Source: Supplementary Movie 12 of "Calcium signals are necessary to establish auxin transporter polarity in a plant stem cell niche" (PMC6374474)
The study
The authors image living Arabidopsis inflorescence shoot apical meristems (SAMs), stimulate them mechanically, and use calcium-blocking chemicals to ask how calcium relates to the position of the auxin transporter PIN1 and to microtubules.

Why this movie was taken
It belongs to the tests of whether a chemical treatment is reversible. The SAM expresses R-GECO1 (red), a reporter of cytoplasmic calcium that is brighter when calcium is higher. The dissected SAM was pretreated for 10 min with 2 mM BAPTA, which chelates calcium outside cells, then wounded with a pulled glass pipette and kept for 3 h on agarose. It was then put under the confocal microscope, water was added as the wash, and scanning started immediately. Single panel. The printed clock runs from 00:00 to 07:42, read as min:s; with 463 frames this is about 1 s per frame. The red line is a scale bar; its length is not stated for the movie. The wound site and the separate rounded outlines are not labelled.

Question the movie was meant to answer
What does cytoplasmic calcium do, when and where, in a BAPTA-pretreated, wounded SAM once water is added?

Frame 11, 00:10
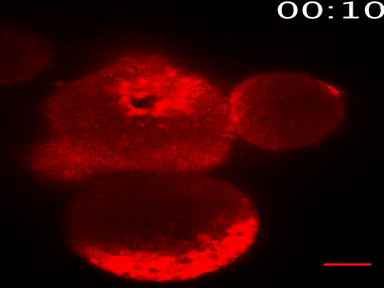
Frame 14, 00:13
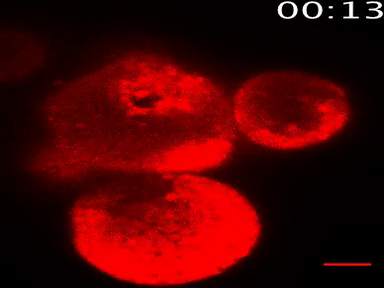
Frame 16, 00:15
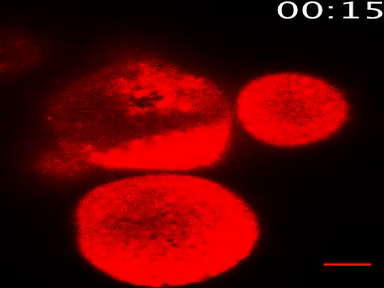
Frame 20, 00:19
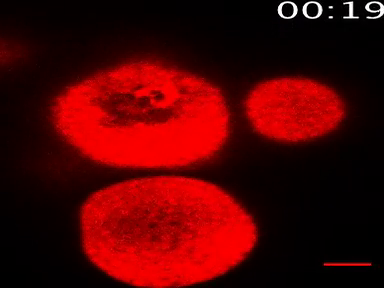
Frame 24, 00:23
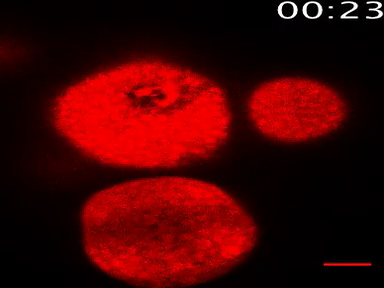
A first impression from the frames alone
All three main organs ignite on the same general side, with the wave crossing dark clefts. In the frames, the lower primordium fires first on its outer flank, including the side nearer the right primordium. The right primordium fires first on its lower and outer rim, and the dome at its corner nearest both primordia. These starting sides face roughly the same direction. The right primordium's outer rim is not the part closest to the dome or to the lower primordium. Inference: an external stimulus sweeping over the specimen, such as arriving water, osmotic dilution or flow, could set this shared orientation, while a relay through the common base would favour the sides near the junctions. The distant organ on the opposite side flares at 00:16, before the dome's centre fills, so a simple planar sweep is not sufficient. A mixed mechanism is possible: external triggering of each organ followed by local relay.

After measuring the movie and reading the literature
Wash-triggered calcium wave enters three organs from one side
In one wounded, calcium-chelated Arabidopsis shoot tip, a calcium wave seen after liquid was added entered 3 of the 5 visible organs from the same side, away from the wound, but a fourth organ did not follow, a fifth showed no flare, and the one comparable movie did not repeat it.

The decisive tests are missing. Nothing in the movies tells where or when the liquid arrived, there is no tracer, no unwounded wash control and no volume imaging. The one comparable movie, a LaCl3 wash, gave no shared direction (0 of 1), though its first response began before tissue was in view. What follows is a description of one specimen.

In that specimen, calcium did not rise from the wound. It rose on the lower-right flank of the lower flower primordium (9.4 s), then at the lower-right corner of the dome (11.4 s), then along the lower rim of the right primordium (12.2 s), reaching tissue around the wound last. After correcting the sideways stretch using the paper's figure, fitted directions are near 110 deg in these three organs. The agreement is softer than it looks: the right organ's interval is 107-163 deg, and the dome shifts to 133 deg when tissue near the wound is kept. The distant organ brightens from its outer side, and the lower-left bump shows no flare while leaving focus. So the rule covers 3 of 5 visible organs.

Across the lower cleft, facing edges fire within 0.5 s in 10 of 12 columns; in 3 of 12 the dome is ahead by 0.4-0.9 s. This argues against a hop from that primordium edge, but the lead is shorter than one frame. Across the right cleft the dome lags by up to 4.6 s, so crossing is not shown there.

A planar external sweep is too simple. It predicts the distant organ at 21 s against 15-16 s observed, fails leave-one-out, and speeds are about 15, 28 and 8 µm/s. A rival the first reader missed is a wave climbing from below: the opening focus search passes through very bright stem and organ bases before the final plane fires, and two of three organs fill partly from the rim. Bright deep tissue may instead reflect expression or display. I rate this rival at 0.4 and an external arrival front at 0.3.

The authors already report that wash transients start away from the wound and suspect washing. Their documents disagree on whether the liquid was water or 3 mM CaCl2. Dilution-induced calcium transients and slowing local waves of 7.5-11.8 µm/s are known, and deionised water alone did nothing in seedlings. What is left is organ timing and a shared entry side in three organs of one apex: a modest new case of a known kind.

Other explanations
(1) A wave climbing from stem or organ bases below the focal plane, cut by a tilted section; about 0.4. For: deeper planes are very bright at clock 0-4 s, before firing in the final plane, with no background change in frames 4-8 to suggest a gain step; rims before centres in 2 of 3 organs; oblique arrival inflates apparent speed; outer flanks first would also suit the distant organ. Against: bright deep tissue may be reporter expression or display; those planes are never revisited; 1 of 3 organs has no rim-first term. A front through the base need not favour the cleft side, contrary to the first reader.
(2) In-plane relay primordium to dome to primordium; about 0.15. For: near-equal times across the lower cleft in 10 of 12 columns. Against: dome ahead in 3 of 12 (below the frame interval, so not decisive); dome edge lags the right organ by up to 4.6 s.
(3) Chance agreement of three organs, or focus artefact; about 0.15. For: one specimen, three organs chosen after looking, wide interval for the right organ, no repeat, refocusing. Against: fronts are sharp and lateral shifts small; three random directions within 30 deg would occur about 2% of the time (post hoc).
(4) Delayed wound wave: not supported; tissue around the wound fires last.

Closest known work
Nearest: PMC6374474 (source, opened): the same movie, already reported as a wash transient starting away from the wound. Left as new: only the per-organ timing and the shared entry side of 3 organs in 1 specimen.
PMC9586480 (opened): local touch and wound waves in cotyledons at initial 11.8 and 7.5 µm/s, slowing with time; matches the dome's speed range; differs in having point stimuli, and water is only its weak control.
PMC3313898 (opened): diluting rice cells with water gives a Ca2+ transient blocked by BAPTA and La3+; same class of stimulus, no spatial data.
PMC8904797 (opened): trichome touch waves at 1.0 µm/s from a point.
PMC8622995 (opened): deionised water gave no Ca2+ change in seedlings, which counts against plain water being a sufficient trigger in general.

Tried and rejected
One planar sweep for all organs (misses the distant organ by over 5 s, poor leave-one-out, unequal speeds). Point source: the fit runs to infinity and equals a plane. Purely rim-inward filling: depth alone R2 0.00, 0.23, 0.37. Lateral movement as the cause. Repeat in Movie 11: negative. Raster delay, assumed at most 1 s: changes directions 1-3 deg, speeds 5-16%. Searches for a spatially mapped wash or hypo-osmotic wave in shoot meristems found only the source paper; this covers openly licensed titles and abstracts only.

